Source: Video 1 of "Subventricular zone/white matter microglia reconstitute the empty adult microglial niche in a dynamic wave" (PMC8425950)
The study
The authors remove microglia from the adult mouse brain with a CSF1R inhibitor (PLX3397 in chow), withdraw the drug, and study the myeloid cells that refill the brain, comparing them with the microglia of untreated mice.

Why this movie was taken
It is the control recording for a focal injury test; a companion movie shows a mouse 35 days after drug withdrawal. This mouse did not receive the inhibitor. Live cortex was imaged by two-photon microscopy through a cranial window. Cx3cr1-GFP (Cx3cr1-GFP/+; Ccr2-RFP/+ mice) labels microglia and is shown as bright signal in a single greyscale panel; no RFP channel is evident. Damage was made by laser line scanning at 800 nm for a few seconds (caption: 1–5 s); its timing relative to the first frame is not stated. Imaging depth 200–260 µm below the meninges; the acquired field was about 326 × 325 µm, but the video may be cropped. Each time point is 30 s, over 62 min; the file repeats frames. No clock or scale bar.

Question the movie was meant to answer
How do GFP-positive cells, their bodies and their processes, behave over about an hour after a focal laser injury?

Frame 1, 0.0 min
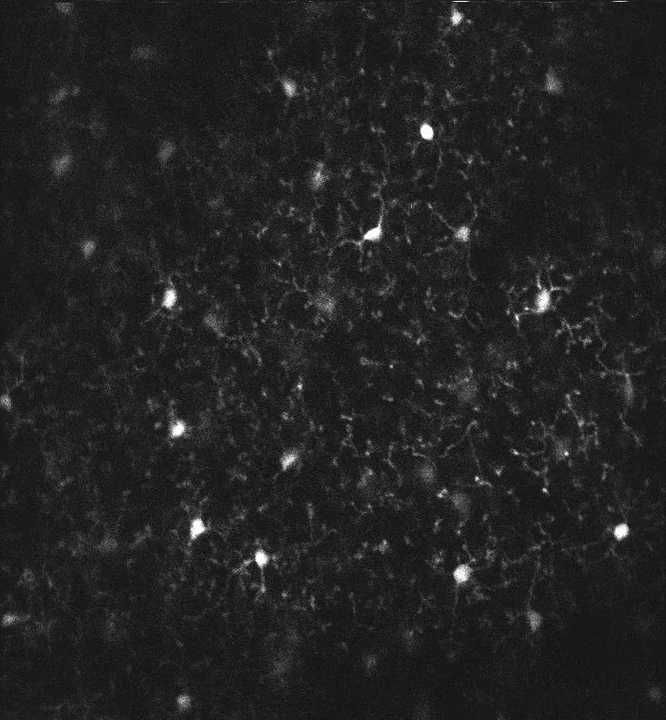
Microglia, the resident macrophages of the brain, tile this untreated adult cortex, and their Cx3cr1-driven GFP fills both cell bodies and processes. The bright somata sit well apart, each sending out a few thin primary processes that branch into fine twigs, so neighbouring cells share out the tissue with little overlap. The many short fragments and specks between somata are mostly branches crossing the thin optical section, and the blurred, dim bodies are probably cells just above or below it.

In healthy cortex, other work shows that microglia keep their bodies nearly still while their processes continually extend and retract, sampling the surroundings. Damaged cells leak ATP; its breakdown product ADP acts on microglial P2Y12 receptors and steers processes toward the source, where their tips can wall off the lesion. The laser injury tests that response here, setting the normal standard for cells that refill a depleted brain.

At this moment the microglia look ramified and surveying. Their processes point in many directions, including across the central territory, which has few bright somata, and no ring of tips or shared orientation marks a wound. Either the injury has not been made or the cells have not yet visibly responded; one frame cannot separate these.

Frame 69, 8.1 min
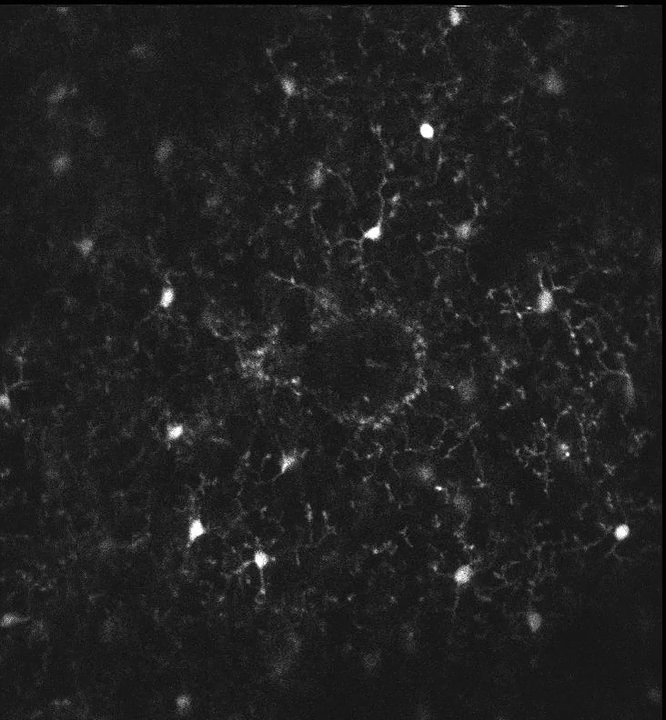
The microglia are now converging on a focal injury with their processes while their bodies stay in place. First the centre empties: over about 3 minutes the fine processes inside it fade from view while tissue farther out holds its signal. The damaged processes may have lost their GFP, or been withdrawn or displaced. Tips gather around this cleared territory by about 3 minutes, form patchy arcs by 4 to 5 minutes, and by 7 to 8 minutes make a nearly continuous beaded ring. Its lower and right-hand arcs move inward at roughly 1.5 to 2 µm per minute. On the opposite side, a separate arc curves around its own smaller dark lobe and closes into a dense clump by about 8 minutes, so the tips have two centres of attraction. The bright cell above the wound keeps its soma fixed as branches reach down toward the ring.

The front advances from several sides at a steady pace, which fits a diffusible cue such as ATP/ADP acting through P2Y12; this movie does not test that. Actin-driven extension of existing branches probably explains a response within minutes, too fast for cell recruitment. A short, faint streak at the middle of the larger dark area, present from the first frame, is probably the damage itself; other work reports an autofluorescent core after such injury (PMC7769883). The injury therefore most likely came before the first frame.

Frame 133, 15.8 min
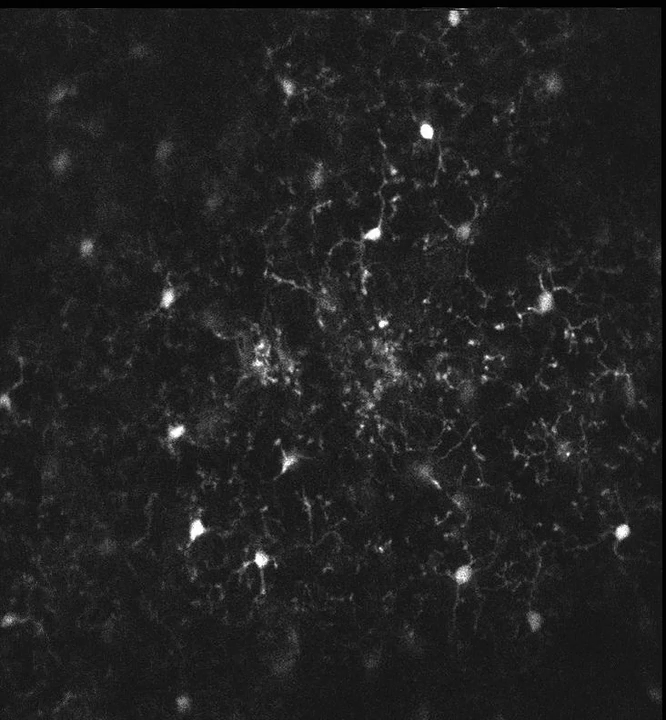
The microglia close their process front onto the injury: tips that formed a ring keep advancing inward until, by about 13 to 16 minutes, the right and lower arcs merge into a loose patch of bright tips. The patch settles on the faint streak inside the ring, which supports the streak as the actual damage and the rest of the dark interior as tissue the tips had yet to cross.

The clump on the opposite side stays put and becomes denser, leaving a gap between two foci about 50 µm apart. The foci are level with each other, and the short streak runs in nearly the same direction. The companion recording, made with the same kind of injury, also has two foci in line and similarly spaced near mid-field. The clump is therefore probably a second site of laser damage, perhaps the other end of the scanned line, rather than a chance local barrier.

Thin, fairly straight processes now trail behind the lower tips, and the bright cell above has lengthened and thickened its branch toward the wound. Somata remain in place, so the cells are redeploying their arbors, probably by continued actin-driven extension up a purine gradient. In cortical slices, blocking P2Y12 or actin remodelling stops this convergence (PMC7769883). Contact with debris, and any engulfment, is not resolved.

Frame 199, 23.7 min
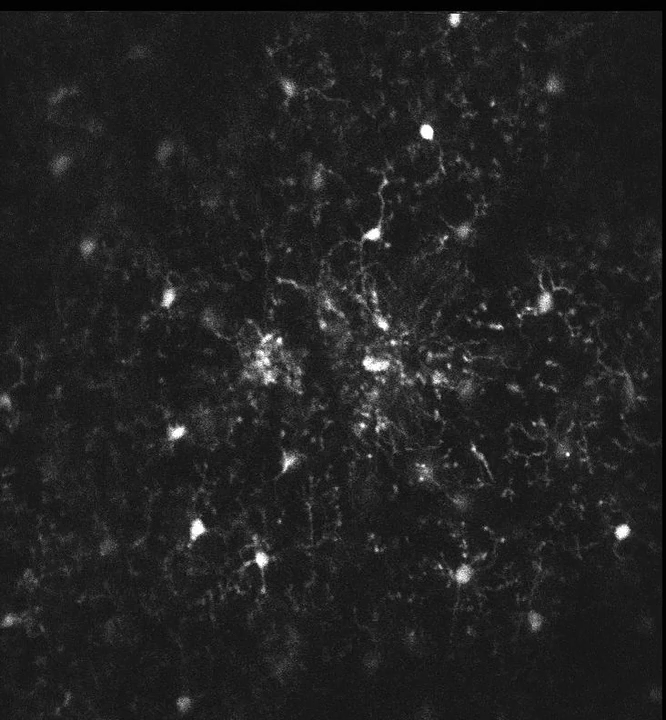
The microglia have turned from advancing to packing: their tips condense the loose central patch into a compact plug about the size of a soma. It brightens through 18 to 20 minutes, is sharp-edged by about 21, and then holds its place. Because it forms from tips already there and no neighbouring soma has left its place, it is probably merged, swollen process ends rather than an arriving cell. Cytosolic GFP would brighten as cytoplasm fills the spot; autofluorescent debris could add to it, but its gradual growth argues against that alone.

Processes now converge on the plug like spokes, including faint straight ones from the upper right, and the bright cell above sends parallel branches to a swollen tip beside it. This suggests that the cue still draws in reinforcements, probably to seal the core. The separate clump also brightens without joining the plug, which favours a second local target, while the lower tips stay looser. Engulfment remains unresolved.

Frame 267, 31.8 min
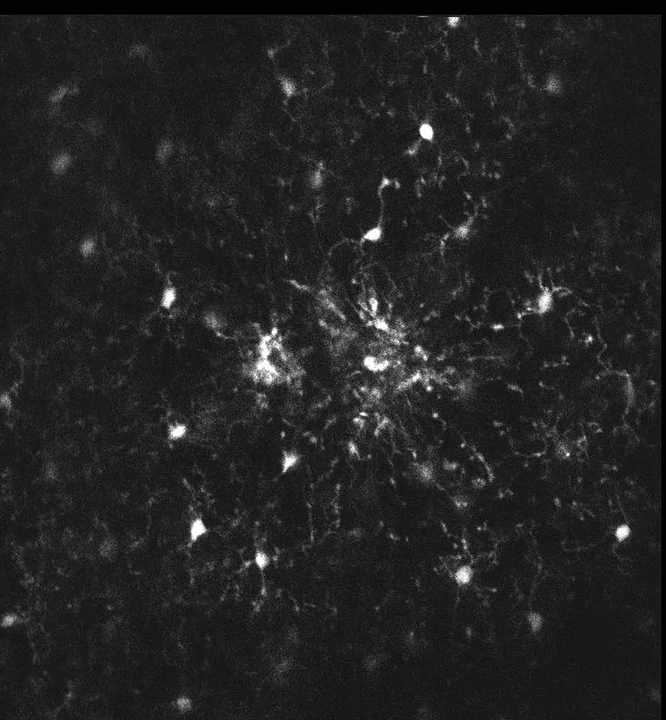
The microglia now hold the sealed core and keep feeding processes into it, a shift from closing the wound to consolidating the barrier. The plug stays put and becomes slightly cup-shaped, while processes from the right gather into thicker strands pointing at it and the swollen tips of the bright cell above bunch closer.

That bright cell is also starting to trim its arbor on the far side. The fine twigs beyond its main far-side branch thin out and are gone by about 28 to 30 minutes, leaving a branch with a blunt, hooked end. Some twigs could have left the optical plane, but the trunk and soma remain sharp.

Recruitment is still reaching outward: from about 28 minutes, an isolated rod-like process at the lower right gains a beaded extension toward the wound. An attractive signal therefore probably persists at half an hour, from continued leakage or from responding cells themselves; the movie cannot tell which. Other work also finds that processes more than 50 µm from a laser injury keep moving after convergence has levelled off (PMC7769883).

The separate clump condenses from a grainy patch into bright, joined strands around small dark gaps. Its tips may be wrapping damaged material there, though uptake is not resolved. A compact bright spot appears below the lower tips by about 30 minutes, probably a swollen process end, since the neighbouring somata remain in place.

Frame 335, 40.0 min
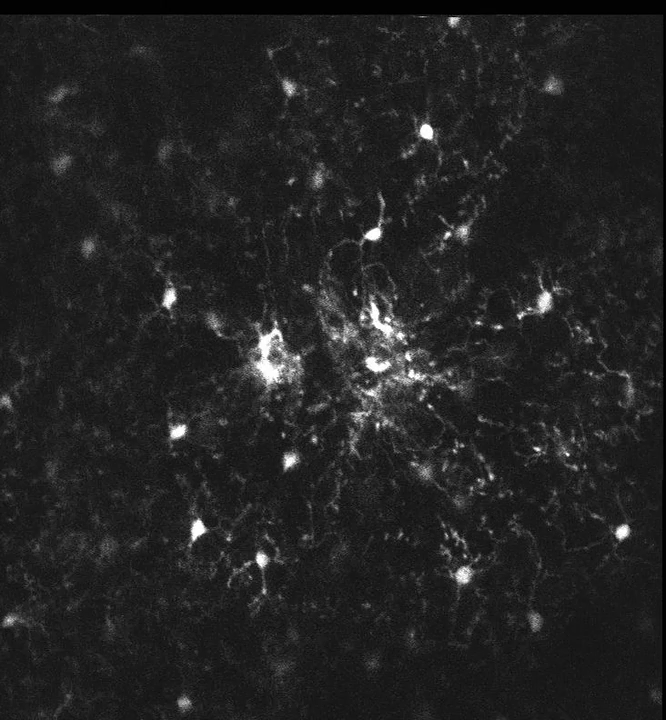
The microglia are now polarising as well as packing: the bright cell above the wound goes on withdrawing its far-side process while keeping its wound-facing branches. Having already shed its fine outer twigs, that process loses its hooked end between about 36 and 38 minutes and is a shorter, straight stub by 40, while the soma stays put. The cell is probably reallocating membrane and cytoskeleton toward the injury, though ordinary process turnover could contribute.

On the wound side, the separate swollen tips beside the plug fuse visually into one thick bright strand, and the lower tips draw into a denser patch. The compact spot below them becomes continuous with a strand, supporting the reading of a swollen process end. The plug itself barely changes.

The separate clump brightens into thick walls around a dark gap, and thin straight processes now run down to it from above. It therefore has its own recruitment, strengthening the case for a second target; wrapping is plausible, but uptake remains unresolved.

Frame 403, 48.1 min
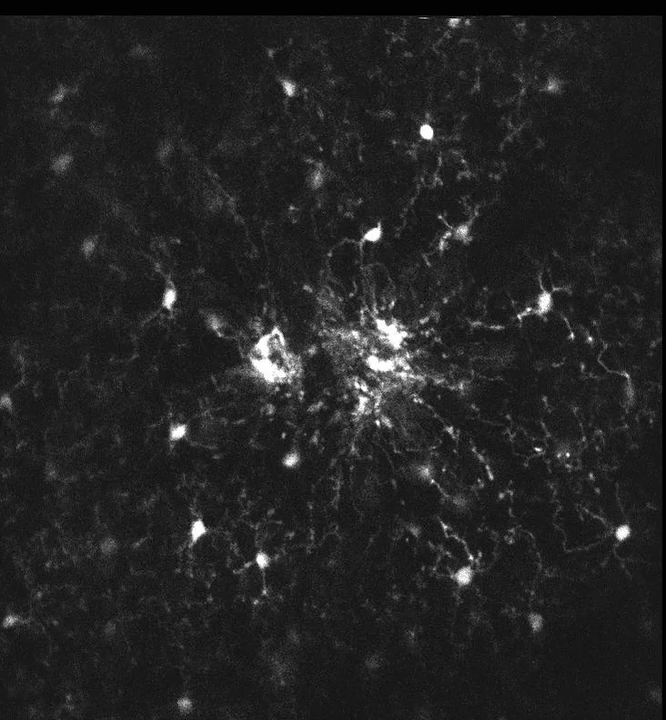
The microglia are still committing their arbors to the wound, and the bright cell above it has nearly finished polarising. Its far-side stub shortens steadily through the whole interval, at roughly 2 µm per minute, to a small nub by about 46 to 48 minutes, while the wound-facing branches persist and the soma stays put. This sustained, one-sided loss makes ordinary turnover a weaker explanation; the cell is probably moving membrane and cytoplasm into its wound-facing branches. A second microglia, just below the separate clump, loses its pointed process on the side away from the injury between about 37 and 44 minutes and looks rounder, so this one-sided trimming is probably not unique to one cell, though a focal change could contribute.

Farther out, the lower-right microglia trades a bushy tuft for a longer, more continuous branch angled toward the injury, and a faint process from the upper left now runs toward the separate clump. Guidance therefore probably still reaches cells well beyond the core.

At the core, the thick strand above the plug shortens into a broad mass closer to it, the plug loses its cup shape, and the lower tips brighten into beads. The separate clump becomes a clearer thick-walled ring around a dark space. This strengthens the case for wrapping, but shows neither closure nor uptake.

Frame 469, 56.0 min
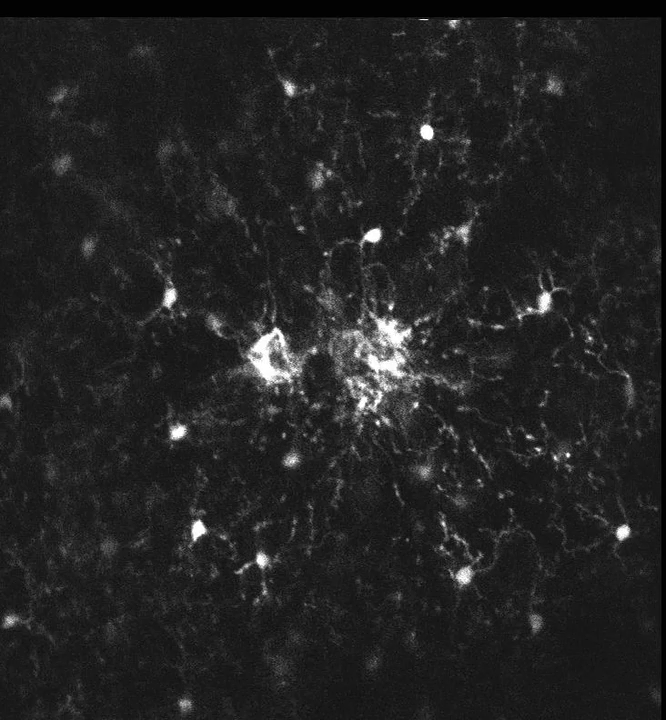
The microglia are now knitting the wound barrier together. The plug and the broad mass above it become joined into one irregular bright patch, and the lower beads draw out into a mesh of short, looping strands. Their swollen tips are probably spreading and interlocking over the core, though merged outlines cannot show true membrane contact.

The separate clump sharpens into an angular, thick-walled ring around one main dark space, while thin processes from above now reach its apex. This fits cup-like wrapping around a persistent object, but the space fluctuates without steadily shrinking, so uptake remains unproven. Between the two foci, a dark oval about the size of a cell body becomes outlined from about 49 to 53 minutes. The oval itself was already dark; it stands out because tips brighten around its edge. It is probably an unlabelled neuron or vessel lying between the two damaged sites, which the tips skirt.

Below the core, new straight radial segments suggest that recruitment continues. The bright cell above has almost lost its far-side nub, yet cells farther out retain branches facing away, so polarisation is strongest near the injury. Bodies still hold their places.

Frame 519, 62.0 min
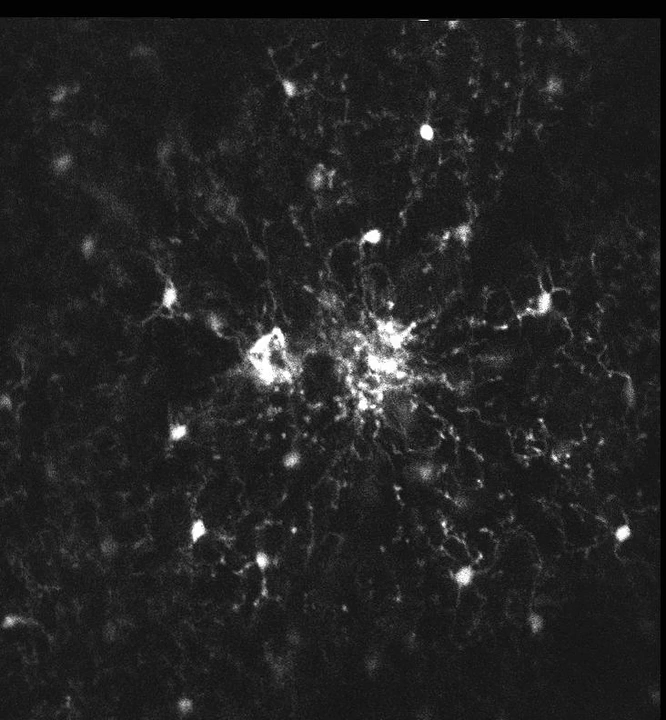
The microglia end the hour holding a process-built barrier, with the core still being remodelled and no soma having moved in. The lower mesh tightens through brief loops at about 59 to 60 minutes into brighter beads and clumps that now run almost continuously into the plug, so tips are probably still swelling and packing together. A straight process on the upper right of the mass becomes thicker, and thin radial branches below and to the lower right look more continuous, suggesting that guidance has not switched off; a slight focal shift could also reveal some of them.

The separate ring keeps its place and angular outline. Its dark space looks narrower at times but fluctuates, so engulfment remains unproven. The dark oval between the foci stays clear of processes, consistent with a persistent cell or vessel.

The untreated response is therefore rapid process convergence, then slow consolidation around stationary bodies. Other work places soma migration and clearance, where they occur, hours to days later.

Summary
Microglia tile the cortex and defend it by redeploying their branches. Damaged cells are known to leak ATP, and its product ADP attracts processes through P2Y12; this movie shows the movement but does not test the signal. At 0 min the cells look ramified, with no shared orientation. Fine processes fade from the centre over the first 3 min. Tips gather from about 3 min, form a beaded ring by 7–8 min and, advancing at roughly 1.5–2 µm per minute, close into a loose patch by 13–16 min. They condense into a soma-sized plug by about 21 min, centred on a faint streak visible from the first frame. A second cluster about 50 µm away closes by about 8 min and becomes a thick-walled ring around a dark space by 48 min.

Recruitment continues as processes align like spokes, and a more distant process extends toward the wound from about 28 min. The bright cell above the injury sheds its fine far-side twigs by about 30 min and then, between 36 and 56 min, almost all of that process, while keeping its wound-facing branches. From 48 to 62 min the plug and its neighbouring tips merge into a bright mesh, probably a barrier that confines damage. The somata stay in place throughout.

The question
Over about an hour, GFP-positive cells keep their bodies in place (bright somata shift by less than about 2 µm) while their processes converge on the injury and pack around it. The movie answers this clearly for visible bodies and processes in this animal. The 0 and 15.8 min frames show the shift from ramified to converging arbors, 31.8 min shows the plug and radial processes, and 48.1 and 62.0 min show consolidation around stationary somata.

It answers only partly how fast the response starts: the streak and early clearing suggest that the injury preceded the first frame, but not by how long. One optical plane cannot show contributions from other depths, membrane contact or engulfment, and a single control mouse cannot show how repopulated cells compare.

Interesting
1. Processes build two separate foci, and one becomes a ring around a persistent dark space (31.8–62 min). The foci are level with each other, and the companion recording has a similar pair near mid-field, so they probably mark two laser-damaged sites, perhaps the ends of the scanned line. I am confident of the two foci, fairly confident of the laser explanation, and unsure what the ring encloses. Varying the length and angle of the scan, with dyes for vessels and dying cells, would test this.

2. The bright cell above the wound loses its far-side process while keeping branches toward the injury. It may be reallocating a limited supply of membrane and cytoskeleton, or preparing to move: in other work, microglia that later migrate to a laser lesion form a leading process and retract the others within hours (PMC13476746). The loss is clear in this plane, its purpose a guess. Tracking whole arbors in three dimensions for a day, with membrane and actin reporters, could separate these.

3. Processes still orient toward the wound after half an hour, which could reflect continued leakage or relay by responding microglia. Other work also reports sustained movement of distant processes after convergence has levelled off (PMC7769883). I am moderately confident of late recruitment, less so of its late extent because focus may shift. An extracellular ATP sensor, and P2Y12 blockade after the plug forms, would test this.

